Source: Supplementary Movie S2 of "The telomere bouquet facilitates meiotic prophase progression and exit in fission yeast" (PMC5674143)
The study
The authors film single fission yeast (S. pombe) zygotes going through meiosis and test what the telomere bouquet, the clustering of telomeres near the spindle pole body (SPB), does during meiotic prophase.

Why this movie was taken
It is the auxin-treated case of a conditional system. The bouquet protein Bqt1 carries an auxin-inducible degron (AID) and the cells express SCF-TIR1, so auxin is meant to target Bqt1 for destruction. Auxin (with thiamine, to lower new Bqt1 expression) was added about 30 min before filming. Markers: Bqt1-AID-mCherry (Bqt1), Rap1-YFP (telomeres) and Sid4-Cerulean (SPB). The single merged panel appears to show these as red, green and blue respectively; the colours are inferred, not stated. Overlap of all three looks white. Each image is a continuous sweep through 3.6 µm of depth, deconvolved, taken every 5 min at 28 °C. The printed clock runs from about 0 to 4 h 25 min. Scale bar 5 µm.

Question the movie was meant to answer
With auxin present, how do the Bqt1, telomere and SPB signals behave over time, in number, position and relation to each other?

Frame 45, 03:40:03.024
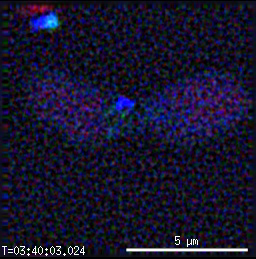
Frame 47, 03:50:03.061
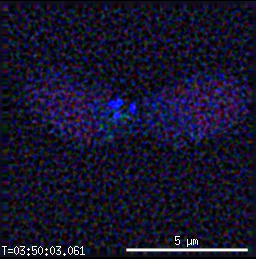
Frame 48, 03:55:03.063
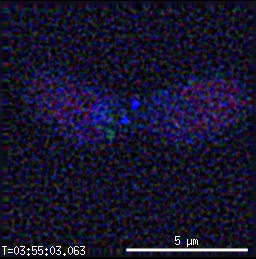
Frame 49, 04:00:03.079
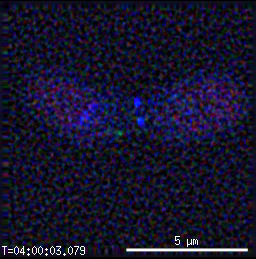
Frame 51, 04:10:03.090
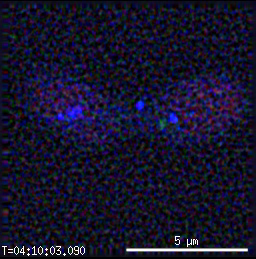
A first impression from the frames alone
Two small, similar Sid4 poles seem to split from a large Sid4 body, which is then discarded. Seen: the broad Sid4 body resolves into a large and a small focus (3 h 45), then a large one and two small ones (3 h 50). At 3 h 55 the large one is gone, two similar foci remain, and a Sid4 cloud appears nearby in one half. It becomes a compact body with more signal than either pole. Established: loss of bouquet function can leave SPBs uninserted and displaced. Inference: the zygote may not simply fragment its SPB. It may shed two pole-competent units from surplus or uninserted Sid4 material and leave the bulk behind, which would be a partial rescue of SPB function. The cloud could instead be an unrelated body entering the imaged depth.

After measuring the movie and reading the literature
Misbehaving spindle pole splits into unequal parts
In one yeast zygote that lost its telomere bouquet, the spindle pole marker splits into two small matching dots and one larger body that ends up in one half of the cell; the authors call this fragmentation, and it may be one pole coming loose while its partner divides, as they describe for another zygote.

Fission yeast builds its meiotic spindle from a spindle pole body (SPB) inserted in the nuclear envelope; without the telomere bouquet insertion often fails (stated). Did this zygote shed two working poles from surplus Sid4? The decisive test, tubulin and an envelope marker in this cell, does not exist, so pole function and insertion stay untested.

The sequence itself is real in this one zygote. The Sid4 body is single until 3 h 40, large plus small at 3 h 45, large plus two small at 3 h 50. At 3 h 55 two foci remain beside a diffuse patch in the left half. The patch is at least 12 SD above earlier frames, has little red or green and is in the separate SPB channel of Fig 7b. It becomes compact, with a core 1.5-2 times either small focus. The large body was already drifting left and the patch lies on that track, with one larger step, so they are probably the same body (inference).

Surplus material is not needed. Sid4 rises in normal meiosis: in both no-auxin movies one SPB gives two and then four foci with rising summed signal. Displacement of one Sid4 focus from the chromatin, while the other makes the later spindle, occurs in 2 of 2 other auxin movies, but these are rdh54-deleted cells, and only 1 of 2 (S4) ends as two small plus one large. S4 also differs: its bodies start equal and its two separations are about an hour apart, against 10 min here. In supplementary Fig S11a,b, one SPB gives several foci without an obvious bulk body. So dislodge-and-divide is my preferred reading at about 55%, and plain fragmentation remains a serious rival at about 30%. A Rap1 spot close to the moving focus in two frames favours the first, weakly.

The source paper reports most of this: this cell's SPB 'became fragmented', Fig 7b shows the bodies, and for Movie S4 one SPB dislodges while another divides. One dislodged SPB giving up to four gamma-tubulin dots is reported elsewhere.

What is left is small: an unequal split starting by 225 min, before the stated 240, and a brief diffuse phase. Blur in a continuous depth sweep is an adequate cause of the latter. I could not test the cloud in other movies automatically, as the search missed the known case, and clipping prevents a mass balance. Observation confirmed; two units plus a bulk body supported; rescue by shedding surplus not supported.

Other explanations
1. Fragmentation of a non-functional SPB, the authors' wording for this cell (about 30%). For; S11a (bqt1 deletion) and S11b (auxin from the start) show one SPB giving about three foci with no obvious bulk-plus-cloud pattern, and one Alp4 dot can split into four in bqt1 sad1.2 cells, so splitting does not require a working spindle. Against: two equal foci, outward movement of B, Rap1 spot with B. S2 cannot separate this sharply from the best explanation.

2. Partial rescue by two pole-competent units shed from surplus Sid4 (about 5%). For: small equal foci leave a larger mass. Against: normal Sid4 growth suffices (S1, S3); pole competence is unseen.

3. Cloud is an unrelated or autofluorescent body entering the depth (about 10%, including the large focus becoming a pole). For: diffuse at frames 48-50; no untagged control; an 18 px step. Against: appears as the large focus vanishes, on its track, in the Cerulean channel with little red or green. For the large focus becoming a pole, the needed link is about 19 px, against about 9 and 4 px for the small foci.

4. Display or codec artefact: rejected (separate channel; at least 12 SD).

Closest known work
Nearest: PMC5674143 (source, opened): same film, same split, called fragmentation; dislodge-and-divide described for S4 with tubulin. Left over: the unequal make-up of the S2 split and the brief cloud.

PMC8435293 (opened): uninserted SPBs sit away from the envelope in bqt1-deleted cells; in a subset of bqt1 sad1.2 cells one Alp4-GFP dot splits into four, tied to dislodged SPBs by Sid4 and Sad1 markers. Differs: no SPB-made spindle, no unequal split.

PMC5017736 (opened): SPBs detached from the nuclear periphery and monopolar spindles counted in bqt1 and taz1 deletions. Differs: no late split followed.

Tomita and Cooper 2007 and Fennell 2015 are cited in these papers; not opened.

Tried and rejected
Clipped Gaussian fits for a Sid4 mass balance: totals vary widely (large body 66k at frame 46, 32k at 47; cloud 32k to 90k), so no conservation or gain is claimed. A diffuse-blob search over all movies: failed its positive control (did not find the S2 cloud), so its blank result in S4, S5 and S1 is not used; its one hit, S3 frame 1 (z 5.2), lies far from the late stages. Red and green excess in the cloud: small. Repeated frames: none. Whole-cell blue falls between frames 47 and 54 (36.8 to 30.2): mixes bleaching and diffuse signal, so uninformative.

